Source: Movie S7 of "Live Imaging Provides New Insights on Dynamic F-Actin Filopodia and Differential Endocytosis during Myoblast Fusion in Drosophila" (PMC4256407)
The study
The authors use the dorsal pharyngeal musculature of the Drosophila embryo to study how fusion-competent myoblasts (FCMs) join growing multinucleate myotubes. These muscles move little while forming, which suits live imaging.

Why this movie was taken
To follow one FCM and its neighbouring myotube at short time intervals. It shows a live stage 13 embryo with no fusion-blocking mutation, expressing two reporters under twi-Gal4: gap-mCherry (membrane; appears red) and Actin-GFP (actin, both monomeric and polymerized; appears green). Overlap appears yellow. The colours are inferred from the reporters and frames. Single merged panel, spinning-disk confocal, Z-series with 0.5 µm steps; whether frames are single planes or projections is not stated. About 12 s between frames; printed clock 0 to 425.5 s. Scale bar 5 µm. The asterisk marks the FCM of interest; an arrow and an arrowhead mark features the authors point out.

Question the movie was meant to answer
What happens to membrane and actin at the contact between the marked FCM and the myotube over time?

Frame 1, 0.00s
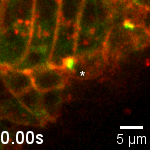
The dorsal pharyngeal muscles are growing by cell fusion: long, multinucleate myotubes lie side by side, outlined by gap-mCherry, while small rounded cells, probably mostly mononucleate FCMs, cluster at their margins. From other work in fly embryos, the FCM adheres through Sns to Duf/Rst on the myotube. Arp2/3-driven branched actin then builds a dense focus, mainly in the FCM, that pushes finger-like protrusions into the myotube. The myotube resists with its own cortical tension, and the opposed membranes are forced close enough to fuse. The focus normally dissolves around the time a pore opens.

The marked FCM already appears engaged, with a compact Actin-GFP focus roughly 2 µm across where it meets the myotube. Gap-mCherry is concentrated there too, mostly on the myotube-facing side, while the actin extends toward the FCM. This fits an FCM-based focus pressed against folded or piled-up membrane, but both cells express both reporters, so ownership is an inference. The FCM still has a faint outline of its own, and no opening is resolved, though a small pore would escape detection. A second actin-rich focus farther along the tissue may be another fusion site. The series will test whether actin and membrane disperse together or separately, and whether the FCM is absorbed.

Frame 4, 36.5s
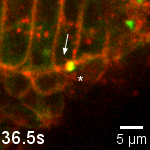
The marked FCM is still held at the pre-fusion contact, and its actin focus is being maintained rather than dissolved. Actin-GFP stays bright and about 2 µm across, and it now overlaps gap-mCherry almost completely as the membrane-rich fringe on the myotube side shrinks over the first 25 s or so. The opposed membranes may be getting packed more tightly around the actin, though a small tilt or focus shift could also narrow the fringe.

At the arrow, a faint, thin gap-mCherry strand now runs from the focus into the myotube's cytoplasm. It could be a finger pushed in by FCM actin or a thin fold of myotube membrane; it carries no clear Actin-GFP, and one frame cannot settle this. The membrane boundary between FCM and myotube looks continuous on either side of the focus, so no merging is evident.

At the second focus, actin persists while the overlapping membrane signal falls away, suggesting that the two can separate.

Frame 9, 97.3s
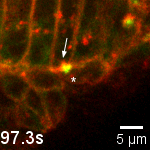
The fusion site is still engaged, but its membrane is being remodelled around an actin focus that persists. From about 60 s, gap-mCherry builds up again on the myotube side. It forms a blunt peak reaching roughly 1 µm into the myotube by 73 s, then a broader, uneven cap with short points by 97 s. Actin-GFP stays strongest toward the FCM, with mixed signal reaching into the cap's base. This fits FCM actin repeatedly pushing short protrusions that fold the opposed membranes, though myotube ruffling could look similar. The thin strand at the arrow did not last, so it was short-lived or left the focal plane.

The renewed cap weakens my earlier idea of progressive tight packing. A boundary still separates the myotube from the cells beneath, so there is no sign of absorption. However, the rounded outline beside the focus is about 9 µm wide, so it may enclose more than the marked FCM, and I cannot use its shape alone to follow that cell.

The second focus shows that actin at these sites can fluctuate: its actin falls sharply by 60–73 s, then brightens again by 97 s inside a membrane-rich halo. Some refocusing may contribute, since the neighbouring cells' outlines also change.

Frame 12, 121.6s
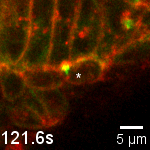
The actin focus is becoming more polarized: its myotube end stays packed with membrane, while actin at its other end extends away from the myotube. By 109 s a tapering Actin-GFP tail, roughly 1 µm long with little gap-mCherry, projects from the focus, and it persists through 121 s. The centres of the actin and membrane signals move apart across the contact, from about 0.25 µm at 97 s to 0.5 µm at 121 s. The membrane cap on the myotube side loses its short points and becomes a smoother dome.

This supports a focus built in the FCM, with actin backing a membrane-folded front. The tail could be new filaments or older network flowing rearward, probably not wholesale disassembly, since the focus stays bright. However, it lies at the FCM's edge beside a neighbouring cell, so its owner is uncertain. The boundary with the myotube looks stronger by 121 s, perhaps partly from refocusing. The wide rounded outline below it is intact, although it shows no internal border between the marked FCM and any neighbour. Nothing indicates fusion.

At the second focus, membrane and actin now sit more side by side, and the actin looks more diffuse.

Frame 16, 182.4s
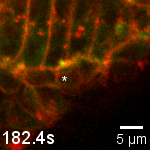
The contact loses part of its actin focus rather than all of it, and the part that survives is on the myotube side. At 146 s Actin-GFP is still a broad mass on the FCM side beneath the membrane cap. By 158 s it has dimmed into two lobes, one toward the FCM and one within the cap. The FCM-side lobe is nearly gone by 170 s, while the other persists, about 1 µm from the earlier peak, and brightens into a compact spot by 182 s. Total actin signal at the site falls to roughly half its 146 s level at its lowest, as the membrane cap flattens into the cell boundary.

This fits turnover of the branched network, with filaments at the FCM-side base disassembling while those at the invading front are kept or renewed. The surviving spot could be FCM actin in a finger or a separate myotube patch. Tissue shift or refocusing could also contribute, as nearby outlines change and the second focus spreads and fades over the same interval. The FCM-myotube boundary still looks continuous, so fusion is not shown.

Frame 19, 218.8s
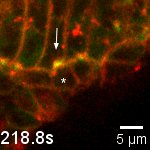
The contact is strengthening its actin focus again rather than completing fusion. The Actin-GFP spot brightens and rounds up by 194 s, then spreads along the FCM-myotube boundary until it is about 2 µm long at 218 s, with gap-mCherry rimming its myotube side. Its total signal recovers only partly, to about two-thirds of that in the first minute. This fits renewed branched-actin assembly pushing on folded membrane over a wider front, though tilt or refocusing could add to the lengthening. At the arrow, only a faint membrane haze extends into the myotube, too weak to call a finger.

The FCM is now clearly a separate cell, roughly 4–5 µm across. Its border with the neighbouring cell first becomes visible as a haze at 194 s and is sharp by 218 s, so the wide outline seen earlier probably took in both cells. The change of focal depth that reveals this border could also have altered the actin signal.

That neighbour gains a small actin patch where it meets the myotubes by 206 s, under a gap-mCherry cap that thickens from 194 s. It is probably another FCM starting its own fusion site, with the same actin-behind-membrane polarity. Mixed actin-membrane spots also strengthen at the opposite end of the margin, so several contacts are active at once.

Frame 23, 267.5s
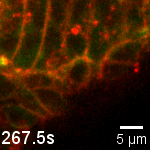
The marked FCM has probably fused with the myotube, and its actin focus dissolves as this happens. Actin-GFP is still compact at 231 s, under a broadening gap-mCherry cap. It is dim and patchy by 243 s and essentially gone by 255 s. Over the same 25 s the FCM's dark, rounded interior shrinks and fills with mixed signal, and by 267 s no separate cell can be recognized there.

Gap-mCherry outlasts the actin: it loosens into a hazy cloud about 3–4 µm across inside the myotube. This could be fusion-site membrane breaking into folds or vesicles as a pore widens and FCM contents enter. No pore is resolved, and the FCM slipping out of focus could mimic absorption. Still, actin loss, membrane spread and cell disappearance coincide here, unlike in the earlier partial loss of actin. A different actin focus, at the opposite end of the margin, brightens over the same period, so bleaching cannot explain the loss.

The neighbouring cell stays round and intact although its small actin patch fades, so losing actin alone does not indicate fusion.

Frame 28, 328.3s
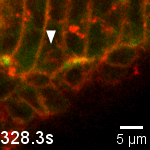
The myotube is now clearing the membrane left at the probable fusion site. At the arrowhead, the gap-mCherry cloud breaks into scattered puncta and short streaks by 304 s, and only faint threads remain by 328 s. No actin focus returns there. The boundary beneath the cloud is weak and hazy at 280–292 s, then reads as a clear continuous line by 328 s. Diffuse mixed signal fills the FCM's former place below it until about 316 s, without a rounded outline. This favours absorption followed by resealing or smoothing of the border, but an out-of-focus FCM remnant is not excluded. The fragments are probably fusion-site membrane vesiculating, then being internalized or spreading into the myotube surface; drift out of focus could also thin them.

The neighbouring round cell, probably another FCM, rebuilds a stronger contact than the small patch it had before. A thin Actin-GFP stripe lies along its border with the myotubes by 292 s, and actin and gap-mCherry then brighten together from 304 s. By 328 s the brightest actin covers about 3 µm, with fainter signal extending it to roughly 5 µm. Actin is clearest on its own side at one end and membrane on the myotube side. It remains a separate cell.

The second focus followed earlier has faded from view. A different focus, at the opposite end of the margin, keeps compact actin beside a separate membrane clump.

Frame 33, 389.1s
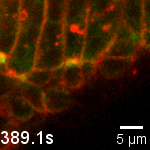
The myotube has now cleared most of the membrane left by the probable fusion. The hazy gap-mCherry threads last until about 352 s, then fade, leaving dark cytoplasm above a smooth, continuous boundary. No large focus returns there. A narrow, faintly outlined profile does appear below the boundary from about 352 s, wedged between the adjoining cells where the FCM had been. It may be a deeper cell coming into view, but a remnant of the FCM cannot be ruled out. Small puncta beside the myotube's lateral membrane resemble ones present there since well before the cell disappeared, so they cannot be credited to this fusion.

The neighbouring probable FCM is concentrating its contact. A separate actin patch at one end fades by 352 s, and Actin-GFP gathers into a focus about 2 µm wide on the FCM side, under a gap-mCherry cap. It remains a separate cell, so this looks like a maturing pre-fusion site.

Farther along the margin, another rounded cell loses its distinct border toward the myotubes by 376–389 s while its other side stays outlined. A faint actin spot near that border is brightest at about 352–377 s and then dims. That might be a second fusion, but focal drift is equally plausible.

The focus at the opposite end of the margin keeps bright, polarized actin, so it remains engaged.

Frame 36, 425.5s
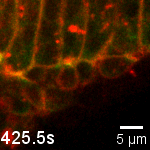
The probable fusion looks lasting at the myotube's border, which stays continuous and carries no large focus, but the marked FCM's fate is still inferred. Below the border, the narrow profile at its former place is now a faintly outlined compartment about 3 µm wide. It is probably another cell coming into view, as a second dark, round cell also emerges on the far side of the neighbour, which points to movement in depth. Small gap-mCherry puncta remain beside the lateral membrane.

The neighbouring probable FCM is still turning its contact over rather than fusing. Actin-GFP on its side loosens and dims along the border by 413 s. Gap-mCherry then gathers into a compact bump about 2 µm wide on the myotube side by 425 s, with mixed signal at its base. A small actin patch sits to one side, above the narrow compartment, so it may belong to that cell instead. Continued protrusion and folding could produce the bump, but the tissue is also shifting. The neighbour stays round and sharply outlined.

The rounded cell farther along the margin that lost its myotube-side border has not regained it; its space now merges with the myotube area, while the distinct line seen there belongs to the next cell out. A second fusion therefore remains possible, with focal drift still an alternative. That outer cell gains a mixed actin-membrane streak at its far end from 413 s, perhaps an early contact.

The focus at the opposite end of the margin loses its bright actin, but it is drifting out of the field, so its disassembly cannot be judged.

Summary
Dorsal pharyngeal myotubes grow by taking in FCMs at actin-rich contacts. In other fly work, FCM-built branched actin pushes protrusions into a resisting myotube, forcing the membranes together; foci there last about 9–25 min [PMC4546610], longer than this 7 min movie. Here the marked FCM already held an Actin-GFP focus about 2 µm across at 0 s, with gap-mCherry concentrated toward the myotube. The focus persisted for about 150 s while its membrane cap changed shape, growing short points by 97 s. Between 146 and 170 s the FCM-side actin was lost and the site's signal fell by about half, then the surviving part brightened and spread along the boundary by 218 s, with the FCM still separate. Between 231 and 255 s the focus dissolved, and by 267 s the FCM was no longer recognizable, so it probably fused. Gap-mCherry lingered in the myotube as a cloud, fragmented by 304 s and mostly faded after 352 s, above a continuous boundary. A neighbouring round cell, probably an FCM, remained separate and rebuilt a stronger contact from 304 s; another cell farther along lost its myotube-side border by 376–389 s, a possible second fusion.

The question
Actin and membrane accumulate together at the contact but disperse separately. Actin sits mainly toward the FCM, under a gap-mCherry cap that bulges toward the myotube (clearest at 97–146 s). Actin then disappears within about 25 s (231–255 s), whereas the membrane spreads into the myotube, breaks into puncta and threads, and fades over roughly another 100 s (267–352 s; 328 s shows the remnants). The movie answers clearly that local actin is lost before membrane, but only partly how the cells fuse. No pore is resolved and both cells carry both reporters. Focal drift could contribute to the earlier actin dip and the FCM's disappearance, and an unidentified narrow profile occupies its former place from 352 s.

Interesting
1. The actin focus shrank and partly regrew before the probable fusion (146–218 s), and a second focus dimmed and recovered between 60 and 109 s. Invasion may come in repeated attempts, with the network turning over between them. Confidence is low to moderate because focus shifted and the early signal was saturated. Full Z-stacks with actin labelled only in the FCM, plus a cytoplasmic dye-transfer reporter to time pore opening, would test this.

2. The neighbouring probable FCM had a small actin patch at 206–231 s, lost most of it as the marked cell disappeared, then built a larger contact from 304 s. Fusion could free myotube surface or adhesion receptors for the next cell, or its contact may simply fluctuate. The order is visible, but causation is a guess from one case. Tagged Duf and Sns, many paired contacts, and ablation of the first FCM would test it.

3. Bright gap-mCherry puncta lay in the myotubes before the marked FCM disappeared, and in one myotube scattered puncta gave way to a large clump by 206 s that lasted to the end. They could be membrane retained from earlier fusions, or ordinary endosomes or reporter aggregates. I am confident they persist, but not of their origin. Endosome and lysosome markers, photoconvertible FCM membrane, and fusion-blocked mutants would distinguish these.

